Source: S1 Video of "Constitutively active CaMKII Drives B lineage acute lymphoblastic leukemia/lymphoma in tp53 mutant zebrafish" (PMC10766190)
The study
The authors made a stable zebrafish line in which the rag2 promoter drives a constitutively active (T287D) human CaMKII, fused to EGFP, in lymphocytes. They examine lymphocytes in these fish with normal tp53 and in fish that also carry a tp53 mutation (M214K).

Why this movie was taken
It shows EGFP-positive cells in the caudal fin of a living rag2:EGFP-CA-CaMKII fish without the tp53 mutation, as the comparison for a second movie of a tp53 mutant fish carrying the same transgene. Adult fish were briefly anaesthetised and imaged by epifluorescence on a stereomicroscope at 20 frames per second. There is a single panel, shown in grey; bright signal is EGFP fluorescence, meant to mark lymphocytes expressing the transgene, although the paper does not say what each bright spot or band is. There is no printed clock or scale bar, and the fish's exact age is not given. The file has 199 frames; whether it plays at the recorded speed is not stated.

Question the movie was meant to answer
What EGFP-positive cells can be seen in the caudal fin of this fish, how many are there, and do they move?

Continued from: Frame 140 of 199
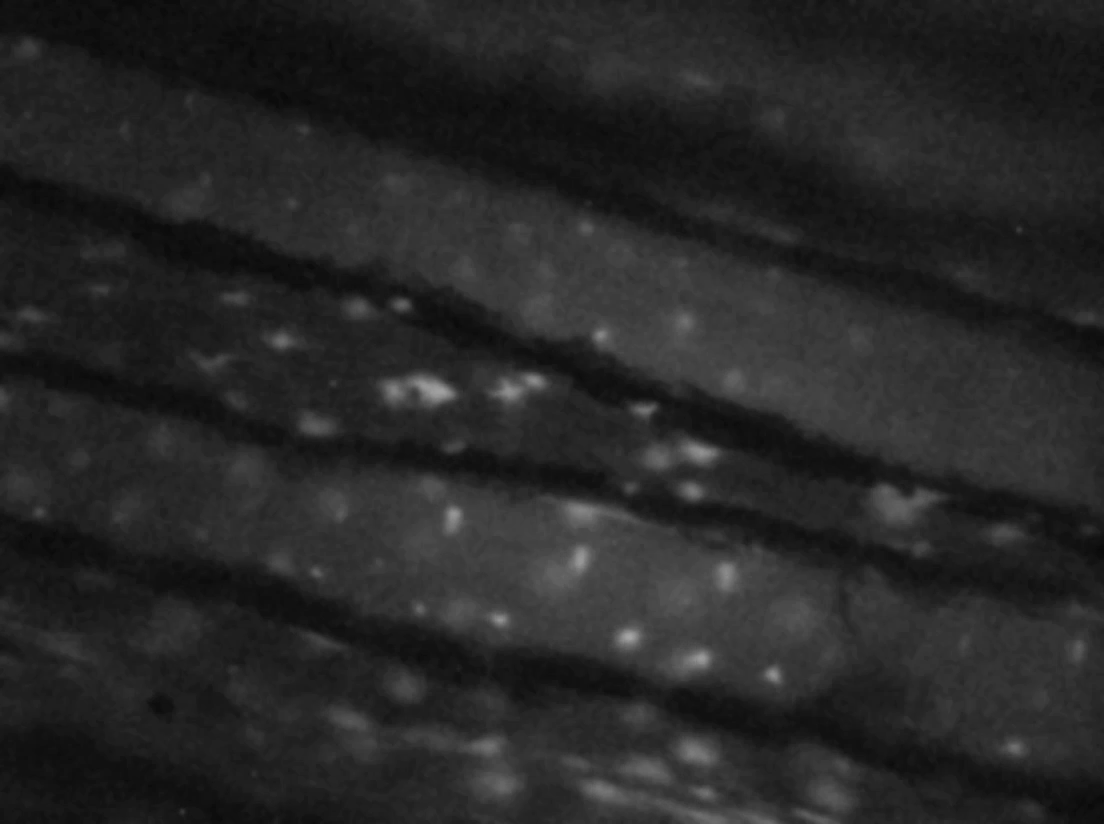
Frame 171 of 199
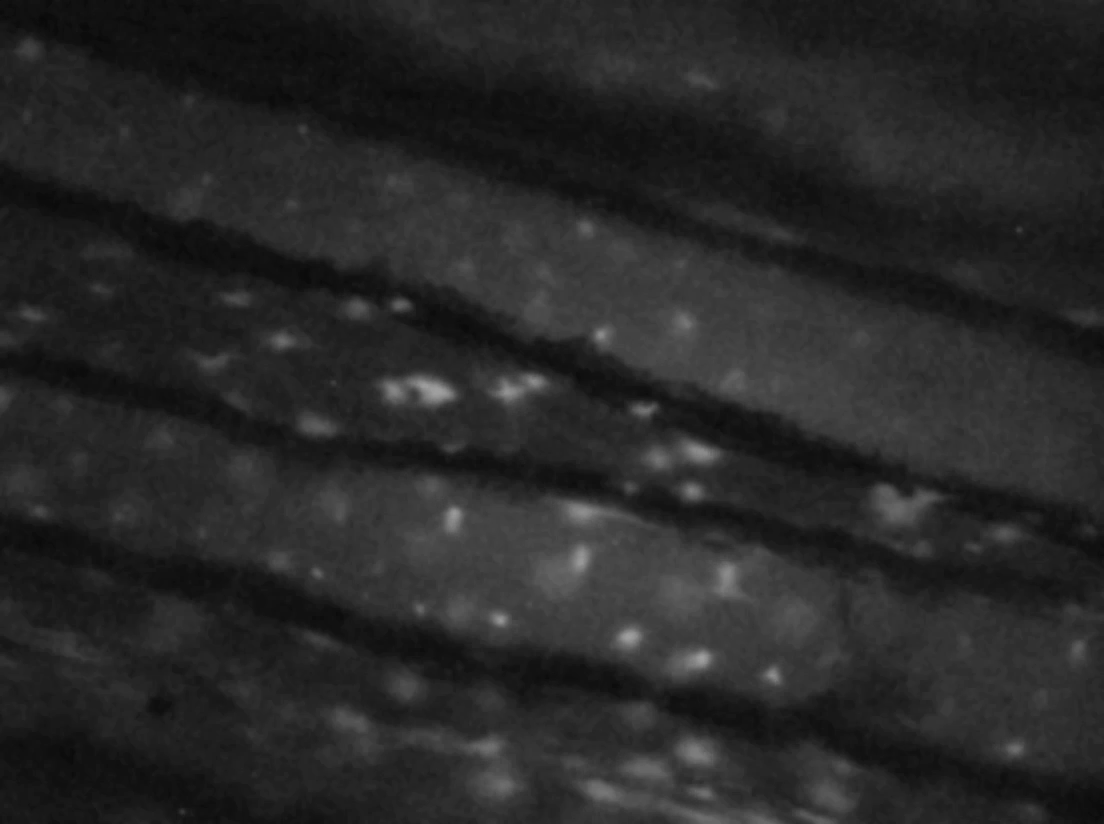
Blood is probably carrying lymphocytes along two opposed routes. A fourth, brighter body repeated the third one's course: at about frames 149–153 it crossed the lower ray past the same compact spot, emerged in the inter-ray strip at frame 155 and is now beyond the lobed group, moving about one body width or slightly more per frame. Two cells taking the same turn strengthens the case for a small vessel crossing the ray and joining the one along its edge.

Over the middle of the lower ray, faint drawn-out bodies run the opposite way. One passed at about frames 154–163 and another entered at about frame 166 and now overlaps the compact spot. Both cover over four body widths per frame, or about 400–700 µm/s for a lymphocyte at recorded speed, which explains the streaked look. In the zebrafish caudal fin each ray contains an artery flanked by two veins (PMC12924073), so fast arterial flow inside the ray and slower venous return along its edges fit well. The inter-ray strip widens in the direction of the ray stream, as expected if that stream runs toward the fin tip.

The other clusters and spots remain fixed at about 8.5 s.

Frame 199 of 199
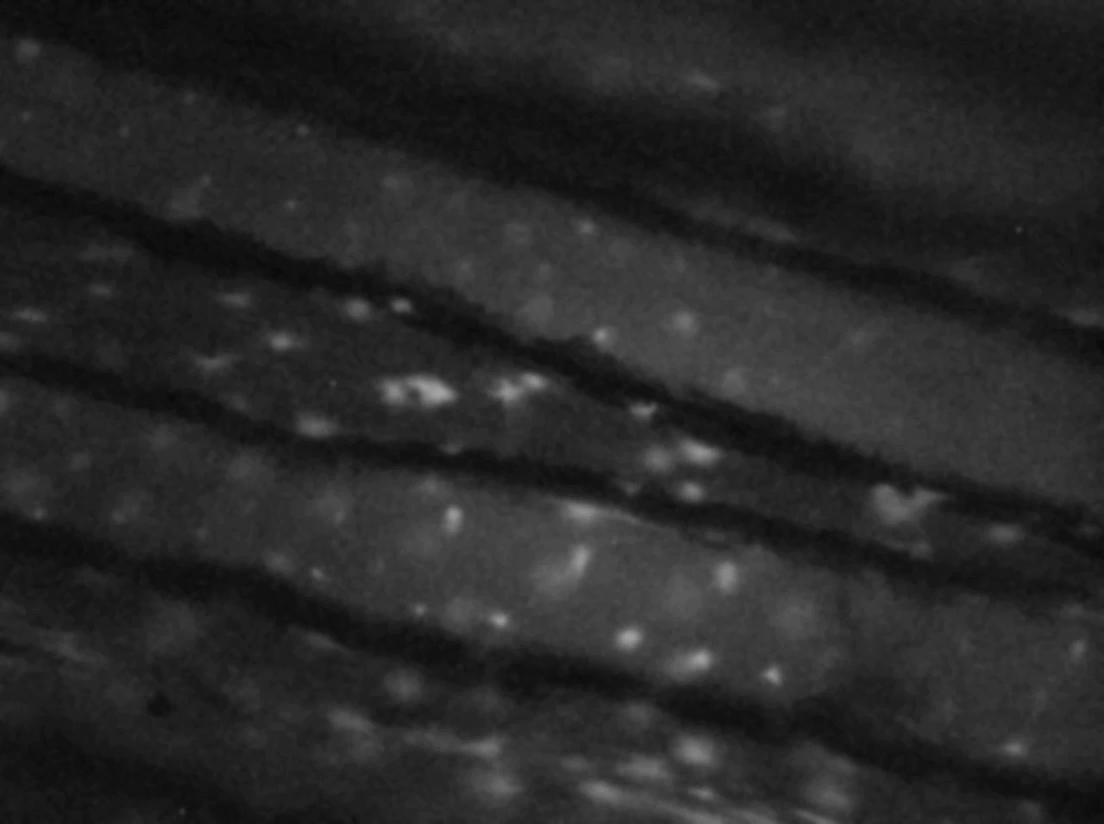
Blood has probably carried the last two moving lymphocytes out of view in opposite directions. The fast one passed the compact spot and continued along the middle of the lower ray as a streak, traceable until about frame 182 and covering roughly four body widths per frame overall; a path over so many frames makes an artery within the ray the likely carrier. The slower one kept to the edge of the inter-ray strip and left by about frame 183. No moving body can be followed in the final 0.8 s.

The dozens of fixed signals have kept their places for about 10 s, against four bodies along the inter-ray strip and two along the ray. T cells streaming through zebrafish fins reportedly crawl at 25–45 µm per minute (PMC13405546), which would carry them about 4–7 µm in this time, roughly a cell width. No fixed signal shifted by more than about a third of one, so none was crawling that fast; only slower movement remains possible. Lodged lymphocytes still can't be separated from pigment cells, and this fish alone can't show whether p53 limits these cells.

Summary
The caudal fin carries two kinds of EGFP-bright signal: a large fixed population and a few small bodies probably carried by blood. The rag2 promoter is active in immature lymphocytes, mainly in thymus and kidney marrow, so lymphocytes in the fin most likely arrived from elsewhere. Dozens of signals, grouped in inter-ray tissue and compact over the lower ray, held their places from frame 1 to 199, about 10 s if playback is at recorded speed. They could be lodged or adherent lymphocytes, or autofluorescent pigment cells.

Four bodies travelled the same way along the inter-ray strip: frames 1–37, 50–82, about 89–108 and 149–183. The third and fourth first crossed the lower ray at the same place and then turned into the strip. They moved about 1–2.5 body widths per frame, some 100–400 µm/s for a 5–8 µm lymphocyte. Two fainter bodies (frames 154–163 and 166–182) ran the opposite way along the middle of the lower ray at about 400–700 µm/s. Each ray of the caudal fin contains an artery flanked by two veins (PMC12924073), so this pattern fits outward flow in the ray artery and slower venous return along the ray edges.

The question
The movie answers this largely. About 60 bright signals are clear and up to about 150 if faint ones are included, but blur, touching cells and possible autofluorescence prevent a reliable count of EGFP-positive lymphocytes. Some do move: six bodies could be followed over many frames, never more than two at once, and with none clearly seen from about frame 109 to 146 apart from one weak trace outside the strip and ray. The first and fourth tracks are the clearest; the frame 154–163 track is the faintest, and the crossing bodies' identity beneath the dark border is inferred. No fixed signal moved by more than about a third of a body width, so none crawled at the 25–45 µm per minute reported for fin T cells (PMC13405546); slower crawling would be missed. In the companion movie of the tp53 mutant, moving signals are visible in every frame, typically about seven at a time by the same measure, against an average below one here. That agrees with more circulating EGFP-positive cells without normal p53, but it is one fish each, in fins of different brightness and focus.

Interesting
1. The stationary signals differ by place: irregular groups between rays, compact spots over the lower ray. In other zebrafish, adult fin T cells occupy inter-ray connective tissue and are excluded from the bony rays (PMC13405546), so the ray spots may be skin lymphocytes or pigment cells. That the signals differ is fairly clear; the cause is uncertain. Imaging non-transgenic siblings, checking emission spectra and staining lymphocyte markers would test this.

2. Two bodies took the same turn, across the lower ray and into the inter-ray stream, while others ran straight along the ray the opposite way. A small vessel linking the ray's own supply, or the vein on its far side, to the inter-ray vein would explain it. Confidence is good for opposed streams and moderate for the link. A red endothelial reporter and injected fluorescent dextran would show which vessels join.

3. Fin T cells elsewhere stream through tissue, yet the fixed signals here stayed still and no passing body lodged. They may not be T cells, or anaesthesia, the active CaMKII or firm adhesion may hold them. This is speculative. Photoconverting fixed cells and following the same fin for minutes to days, with and without the transgene's kinase, would measure crawling, arrival and loss.

